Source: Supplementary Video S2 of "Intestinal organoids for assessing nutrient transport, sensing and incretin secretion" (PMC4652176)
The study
The authors grow organoids from mouse small-intestinal crypts in Matrigel and test whether they can serve as an in vitro model for nutrient transport, nutrient sensing, gut hormone release and live imaging of signalling inside cells.

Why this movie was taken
It belongs to the live-cell imaging part, in which organoids (probably wild type) are loaded with a ratiometric dye and a compound is added. The caption names neither dye nor compound. From the order in the text it is probably the calcium dye Fura-2 (340/380 nm excitation ratio, higher when calcium rises), but the pH dye BCECF (490/450 nm ratio, lower when the cell interior becomes more acidic) cannot be excluded. Compounds used in this part were ATP, glucose, the dipeptide Gly-Sar and CCCP. Single panel, false colours that appear to show the ratio; no colour key, clock or scale bar. Widefield fluorescence; images every 5–10 s for Fura-2 (20× magnification) or 3–7 s for BCECF. Time of addition not stated.

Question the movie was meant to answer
Does the dye ratio in the organoid change during the recording, and if so when, where and in which direction?

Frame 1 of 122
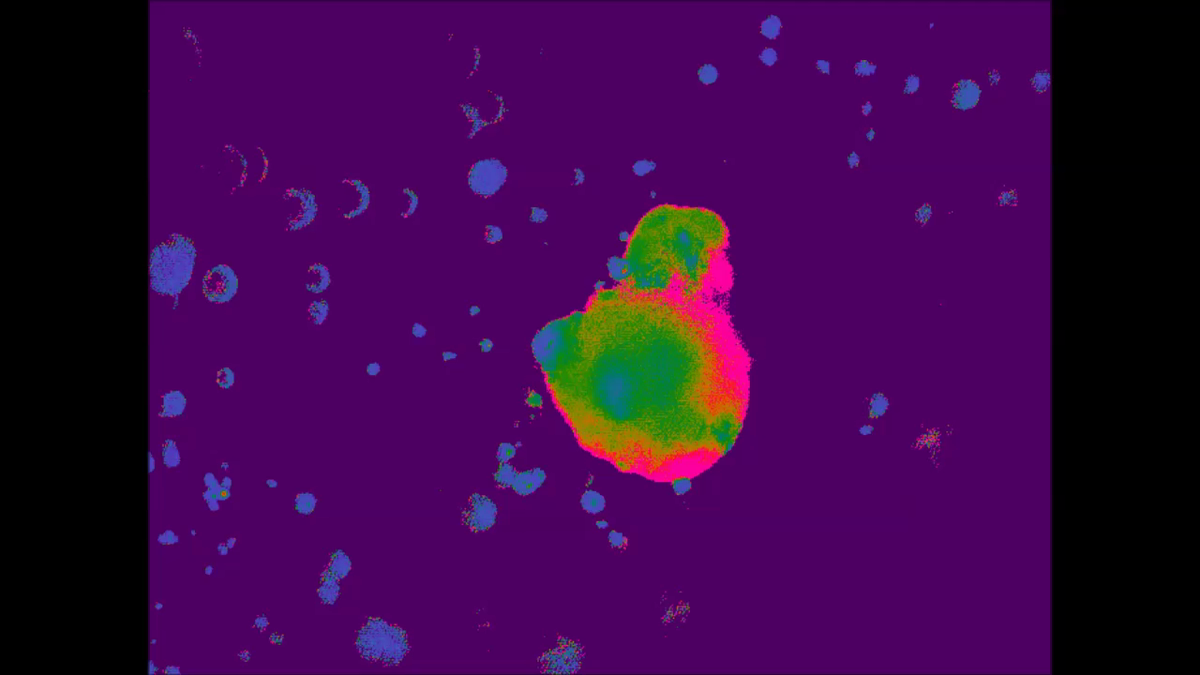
The organoid is a closed ball of mouse small-intestinal epithelium in Matrigel, here a large rounded body with a smaller lobe, probably a crypt-like bud or a second attached cyst. In such organoids, stem and Paneth cells occupy the buds, while absorptive enterocytes and scattered enteroendocrine cells line the rest. Apical membranes face the enclosed lumen and basal membranes face the gel, so a compound added to the bath reaches the basolateral side first.

The dye reports a signal inside these cells, probably cytosolic calcium. With Fura-2, ATP would be expected to act on purinergic receptors and release stored calcium, raising the ratio. With BCECF, proton-coupled Gly-Sar uptake or the protonophore CCCP would acidify the cells and lower it.

At this starting point, probably before addition, the epithelium is already uneven: the centre of the body and most of the lobe share an intermediate ratio, whereas one flank and the lower margin differ strongly, towards the high end if the scale runs in the usual order. Thickness, out-of-focus light or misaligned excitation images could create that rim, so it need not mean different resting calcium. The small surrounding bodies, probably shed or dying cells, sit towards the opposite end, but autofluorescence or leaked dye may set their ratio. Only change from this baseline can reveal a response.

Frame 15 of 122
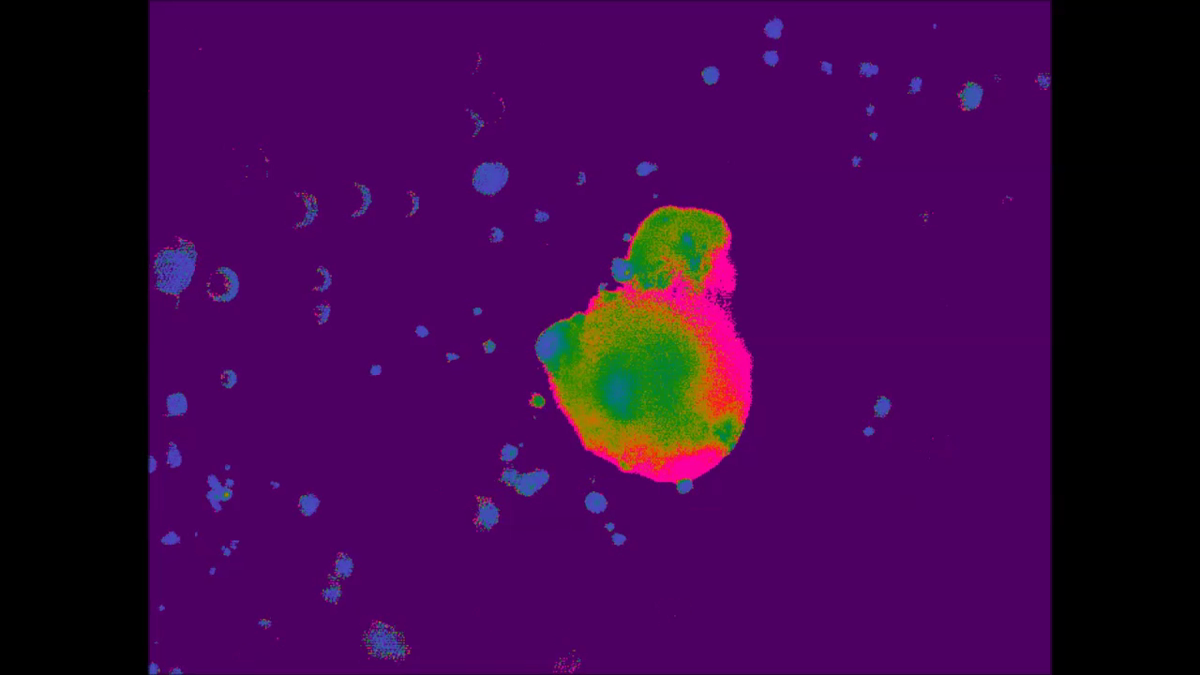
The epithelium stays close to its resting state: no step, wave or single-cell flash crosses the body or the lobe, so nothing yet looks like a response to a compound. If this is Fura-2, store release by ATP would probably have raised the ratio in many cells within a few frames; if BCECF, an acid load should have lowered it broadly. Most likely this is still the baseline before addition.

The only hint of change is a slight, gradual creep of the intermediate zone toward the values of the rim, around the centre and at the neck of the lobe. Meanwhile the faintest bodies in the gel thin out or vanish, probably because bleaching or dye leakage drops their signal below the display threshold. The same loss of dye, or a small focus drift, could shift the organoid's ratio without any change in calcium or pH. The uneven rim persists, so it is a stable feature rather than a passing signal.

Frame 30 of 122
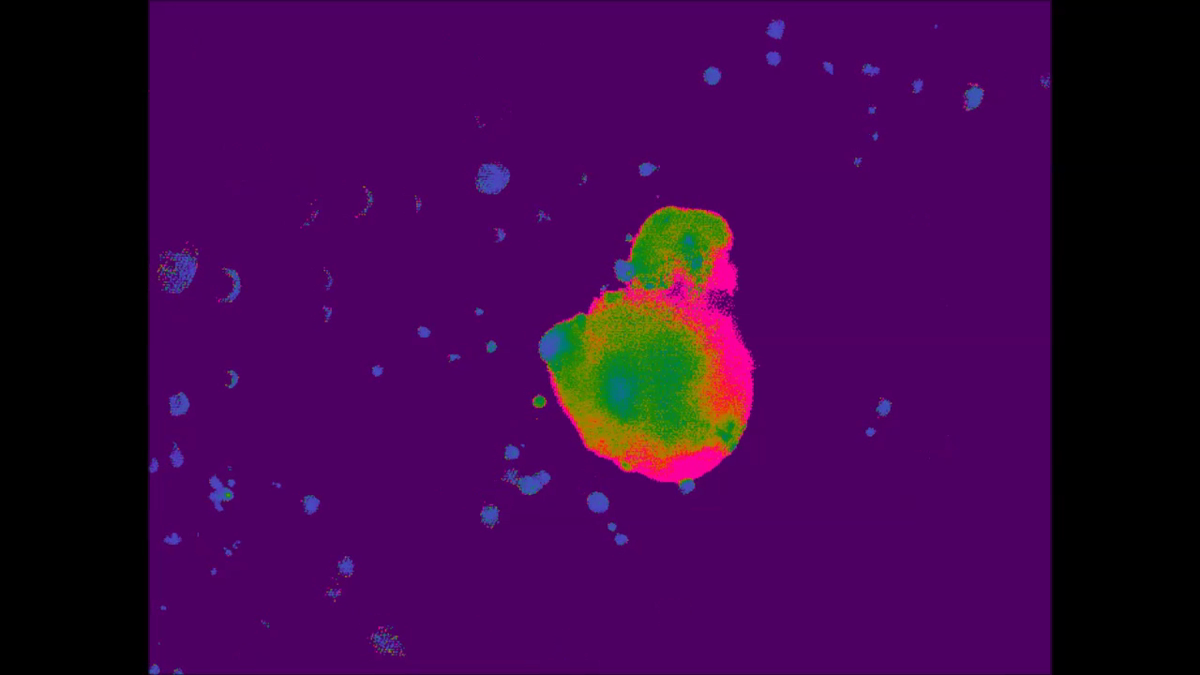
The epithelium still holds its resting state: neither the body nor the lobe shows a step, wave or flashing cell. Each image is held for about five movie frames, so this stretch holds only three new images, roughly 15–30 seconds at the Fura-2 rate. That short silence cannot separate a compound that has not been added from one still diffusing through the Matrigel, or from a weak effect.

The creep toward rim values noted earlier goes on faintly for two images and then steps back in the last one, most clearly in the centre of the body and the shoulder below the lobe, where the signal also becomes grainier. A reversal of this kind fits noise or small focus changes better than the start of a response.

Dye signal seems to keep falling, through bleaching or leakage: more of the faint bodies in the gel break up or vanish, and the gap beside the neck of the lobe widens a little. Because that gap opens within the extreme-ratio flank, the cells there probably give a dim, poorly measured signal, which weakens the case for truly different resting calcium or pH.

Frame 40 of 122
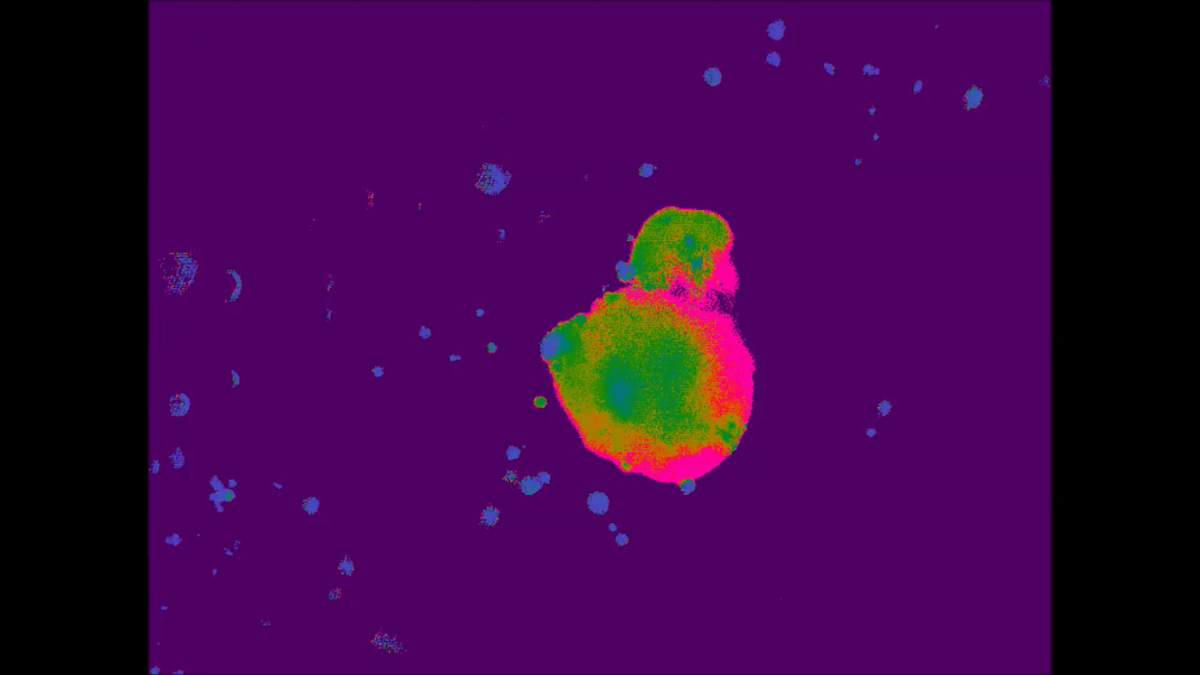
The epithelium remains at rest: no rise, fall or travelling wave appears in the body or lobe, and the low-lying centre, the intermediate ring and the extreme flank keep their places. The ring around the centre of the body shifts slightly toward rim values midway, then partly returns. Only the side of the body opposite the extreme flank, toward its base, stays marginally shifted, too little to separate from noise or small focus changes. A pulse of calcium from internal stores, or a strong acid load, would probably have been larger and shared by many cells.

The faintest bodies in the gel keep losing signal while the organoid's outline and ratio hold. Its cells therefore probably retain enough dye to report a response, except in the dim gap by the neck. The flat trace still fits a baseline before addition, although slow diffusion through Matrigel or a weak response cannot be excluded.

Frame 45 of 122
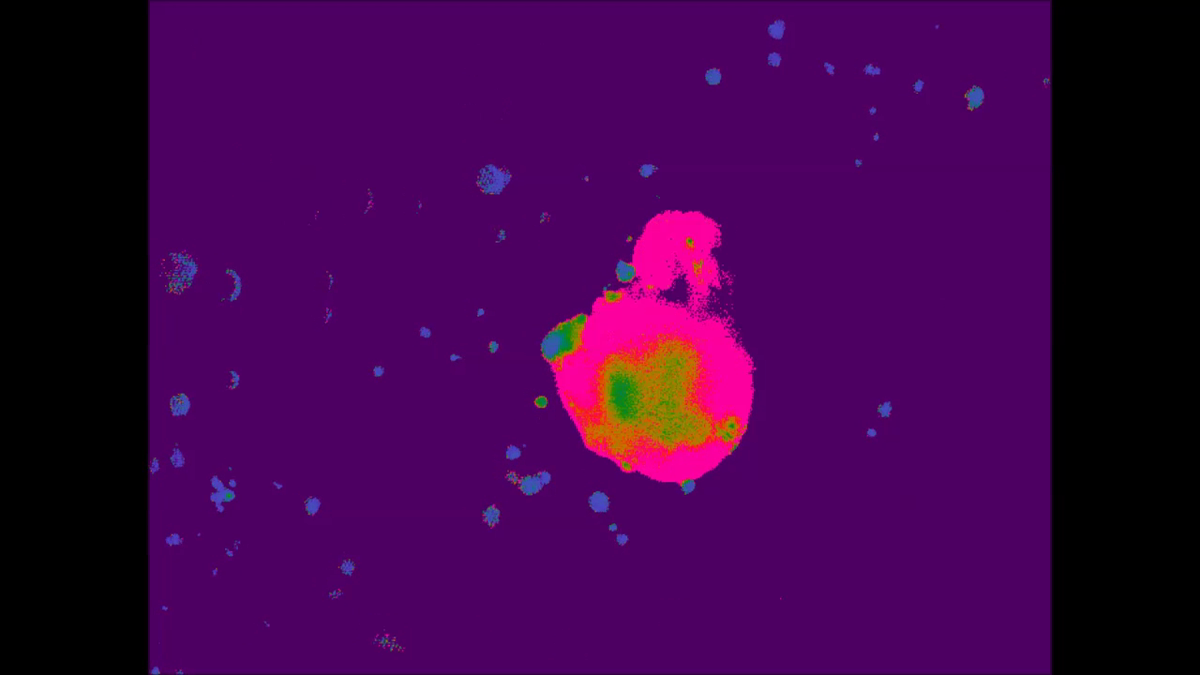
The epithelium now responds: in a single step between two successive images, nearly all of the lobe and the outer part of the body jump to the extreme value previously confined to the flank and margin. If images were taken every 5–10 s, the rise took no longer than that, too fast here to show whether it spread as a wave. The centre moves the same way but stays below the ceiling, perhaps because luminal debris or overlying cells dilute its signal.

The unlit background is drawn at the opposite end of the scale, so the ratio has probably risen. With Fura-2, this would mean cytosolic calcium climbing across many cells, as when bath ATP activates P2Y receptors and IP3 releases stored calcium; ATP gave robust Fura-2 signals in human intestinal organoids (PMC7516017). Gly-Sar remains a candidate, since it raised calcium in mouse villous enterocytes (PMC6971415). Acidification reported by BCECF should lower the ratio and fits less well.

Bodies in the gel and the one attached to the flank barely change, which argues against a general optical shift and suggests they are dead or unresponsive. The lobe's visible outline loses about a fifth of its area while its internal landmarks stay put, so its cells probably did not contract; a 380 nm signal that drops as Fura-2 binds calcium would push the dim edge below the display threshold. The lobe is saturated, hiding the peak size.

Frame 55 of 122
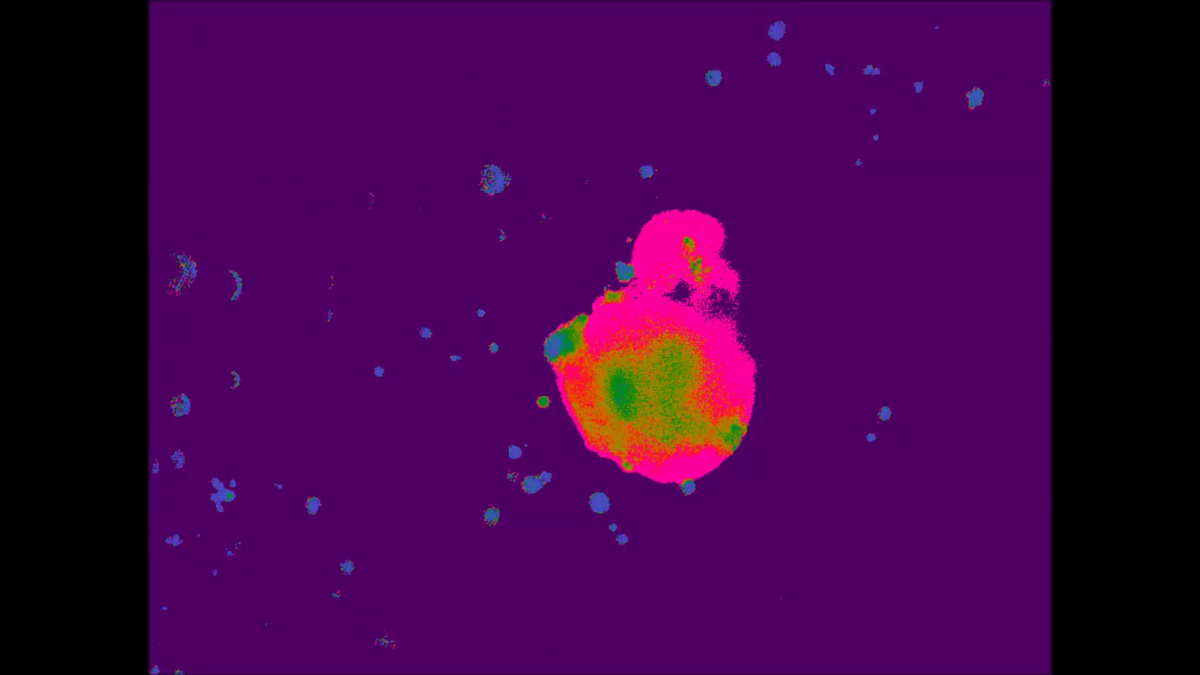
The main body is already recovering while the lobe stays at its ceiling. The flank carrying the attached body retreats from the extreme value to intermediate ones, most in the first new image and less in the second, and the centre shifts back the same way. The rise took one image; this decline has run for two and is still incomplete.

If this is Fura-2, a fast rise with slower decay fits a calcium transient: store release wanes, receptors may desensitise, and SERCA and plasma-membrane pumps clear the cytosol. Reversal argues against cell lysis or permanent dye loss. With BCECF, pH regulation could also restore the ratio, so recovery alone does not identify the dye.

The lobe's cells may have responded more strongly or longer, as crypt-like cells might, but saturation can hide a decline. A hidden decline is likely, because the lobe has already regained nearly half of the outline it lost at the jump, as expected if its 380 nm signal is climbing back. The opposite flank was extreme at baseline, so it cannot show recovery, but the small low-ratio patch at its foot falls back almost to its resting value in one image. Gel bodies keep their low ratio, so the decline is specific to the organoid.

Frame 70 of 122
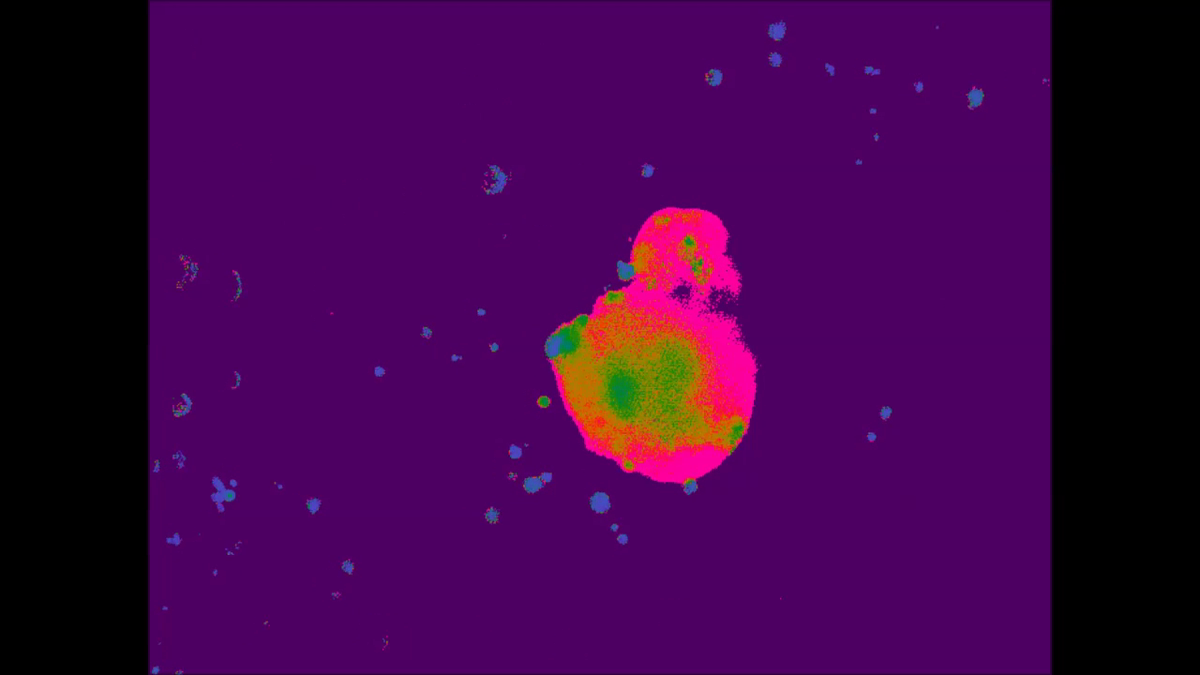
The lobe now joins the recovery, well behind the main body. It stays at its ceiling until about ten frames into this interval. Cells at its tip and on the side facing the small attached body then drop to intermediate values in patches, while the rest remains saturated. Meanwhile the main body keeps declining gradually, and its recovered zone spreads from the flank with the attached body toward the neck.

If this is Fura-2, pumps are still clearing cytosolic calcium, and continued entry through store-operated channels could prolong the tail, particularly if agonist remains in the bath. The lobe's delay may reflect a larger peak, slower clearance, or simply the time its ratio needs to fall back below the display limit. The patches need not be cell groups with different timing, since a shared decline would cross that limit first where the ratio was lowest; no travelling wave is seen.

The organoid's lower side does not share the recovery: its ratio begins to creep the other way, most clearly at the foot of the opposite flank. The same foot was already rising before the response, so dye loss or focus drift may contribute. The flank itself and the lower margin remain extreme, as at baseline. Gel bodies fade further without a matching ratio shift.

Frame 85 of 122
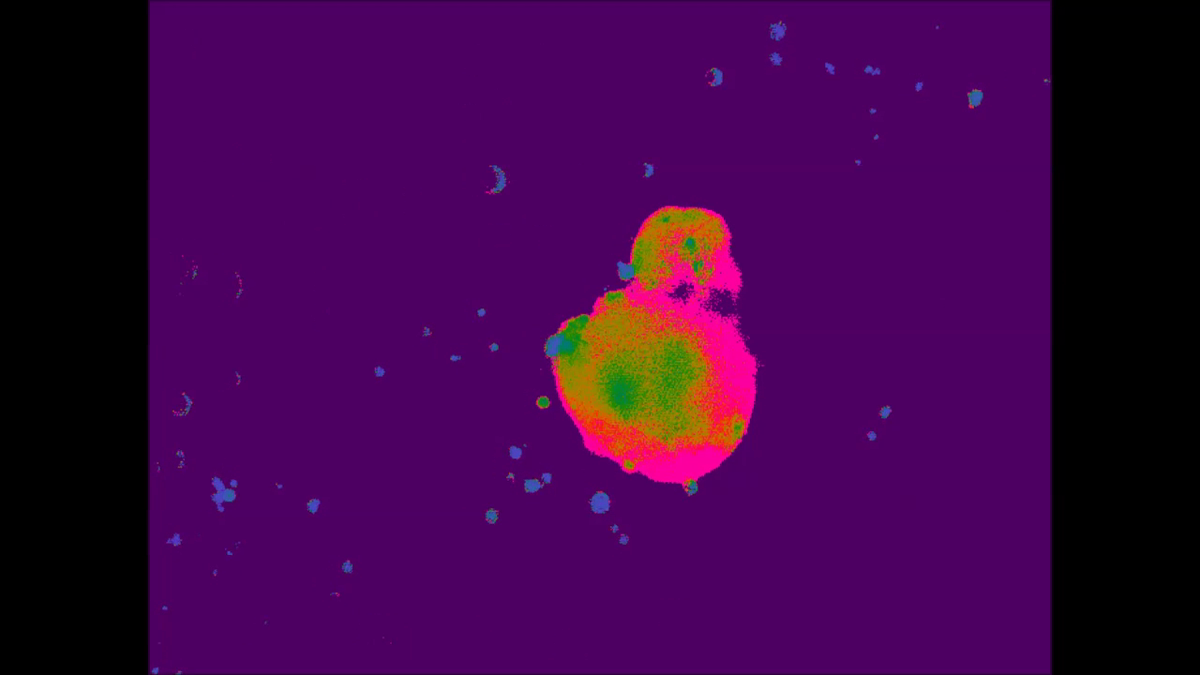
The lobe's cells are now recovering broadly, catching up with the main body. The patches at the tip and beside the small attached body enlarge and merge within about ten frames, leaving most of the lobe at intermediate ratios, and change then slows. Only its edge and the part next to the neck gap stay at the ceiling. This smooth spread fits a shared decay that drops below the display limit at different moments better than separate groups of cells recovering independently.

In the main body, the shoulder below the lobe declines further, but the lower side and the foot of the opposite flank continue their slow creep toward the ceiling, so the organoid is moving in two directions at once. If this is Fura-2, SERCA and plasma-membrane pumps are probably bringing calcium towards rest in the recovering cells, with the slowing decline expected as the calcium excess shrinks. The opposite creep could be a local, sustained calcium entry, but it runs along the dim margin of the organoid, where unequal loss of the two excitation signals would also distort the ratio. No second abrupt rise appears, so there is no sign of oscillation or repeated stimulation.

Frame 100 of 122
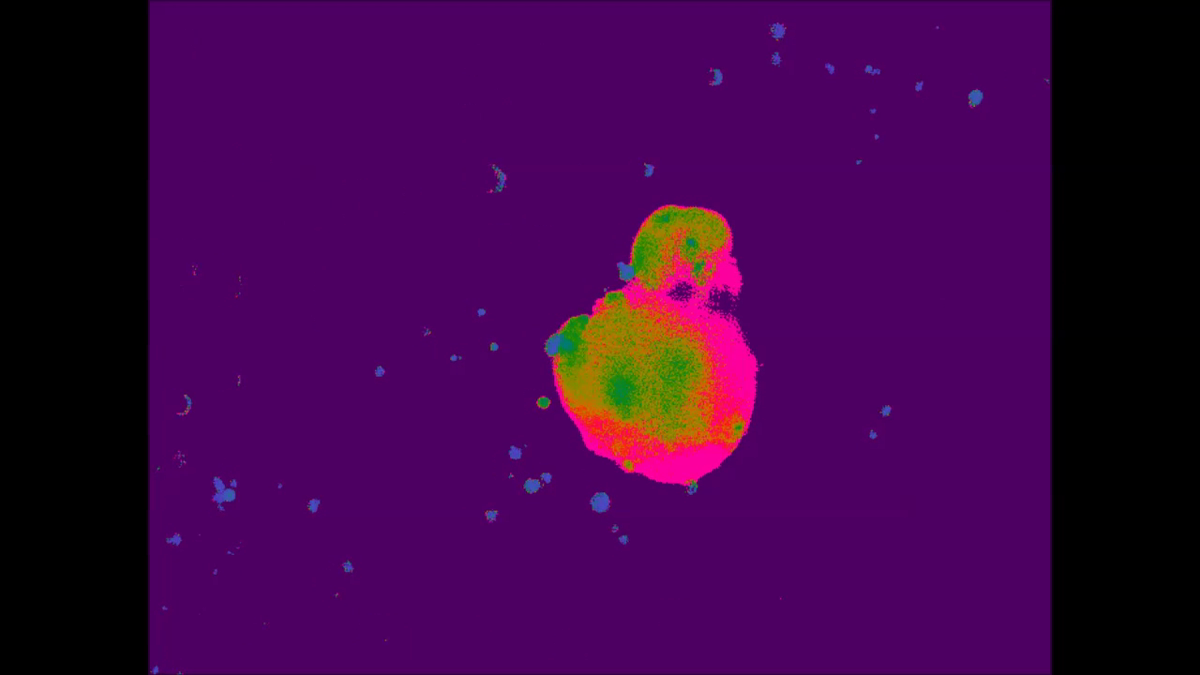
The lobe's cells are in the slow tail of their recovery. Over fifteen frames, the tip and the side facing the small attached body move further from the ceiling, about half as far as in the preceding interval or less, and the interior follows only slightly. The outer part of the lobe now has intermediate ratios similar to the body's centre, a pattern resembling the one before the response, while its interior near the neck is still clearly raised. If this is Fura-2, calcium removal by SERCA and plasma-membrane pumps is probably nearing balance with leak and any remaining entry; with BCECF, pH regulation would slow similarly as pH normalises.

The main body has almost levelled off. Its shoulder below the lobe declines slightly, while the centre holds. The lower side beneath the attached body has stopped rising appreciably, but the foot of the opposite flank still creeps toward the ceiling. That could be a sustained plateau, though uneven dye or optics may contribute. The opposite flank and neck remain at the ceiling, so they reveal nothing about recovery. No second abrupt rise occurs, so the cells still show a single transient.

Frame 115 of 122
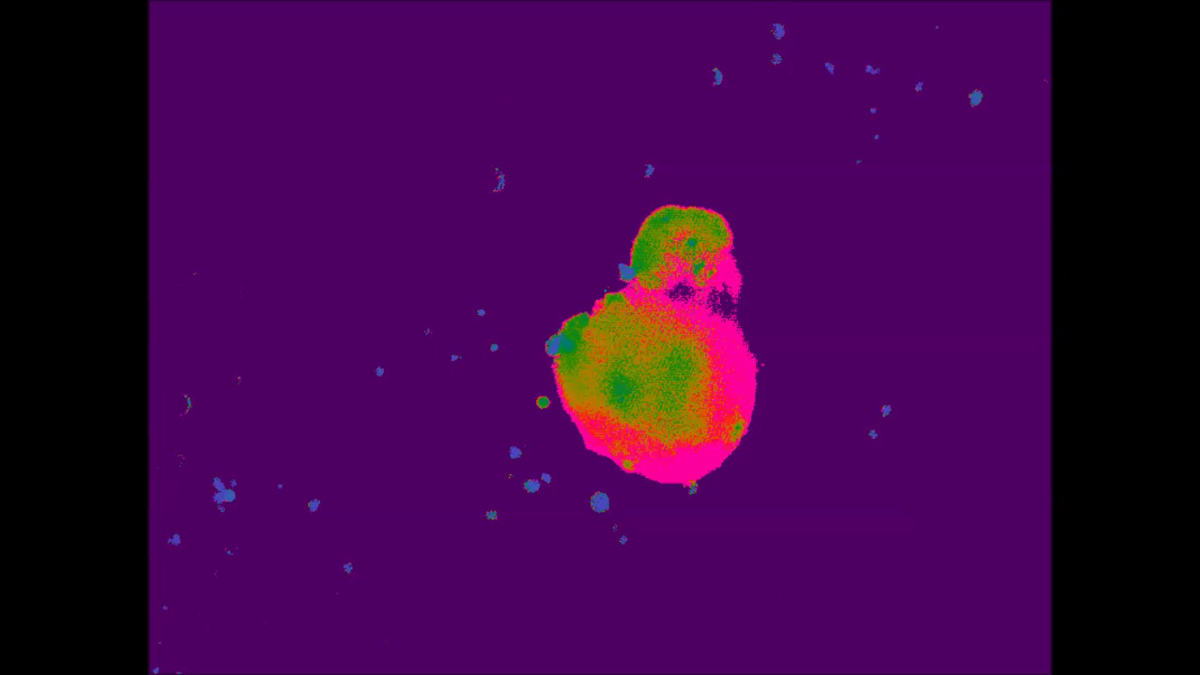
The organoid has settled into a near-steady state. Only the lobe's cells still recover, and barely: over these fifteen frames its tip and the side facing the small attached body slip a little further, bringing that side close to its resting ratio, while the interior toward the neck stays raised and unchanged. The main body is flat. Its recovered zone no longer spreads, and the centre and lower side shift marginally back toward the ceiling, if at all, which is too little to call a second rise.

If this is Fura-2, calcium removal by SERCA and plasma-membrane pumps now roughly matches leak and any remaining entry. The still-raised lower side beneath the attached body could reflect a small sustained influx with agonist still present, but its rim was already high before the response, and uneven dye or optics could also hold it there. With BCECF, acid extrusion balancing acid load would look equally flat. The saturated flank and neck stay uninformative. The lack of renewed activity fits one transient without oscillation, though it cannot show whether the cells could respond again.

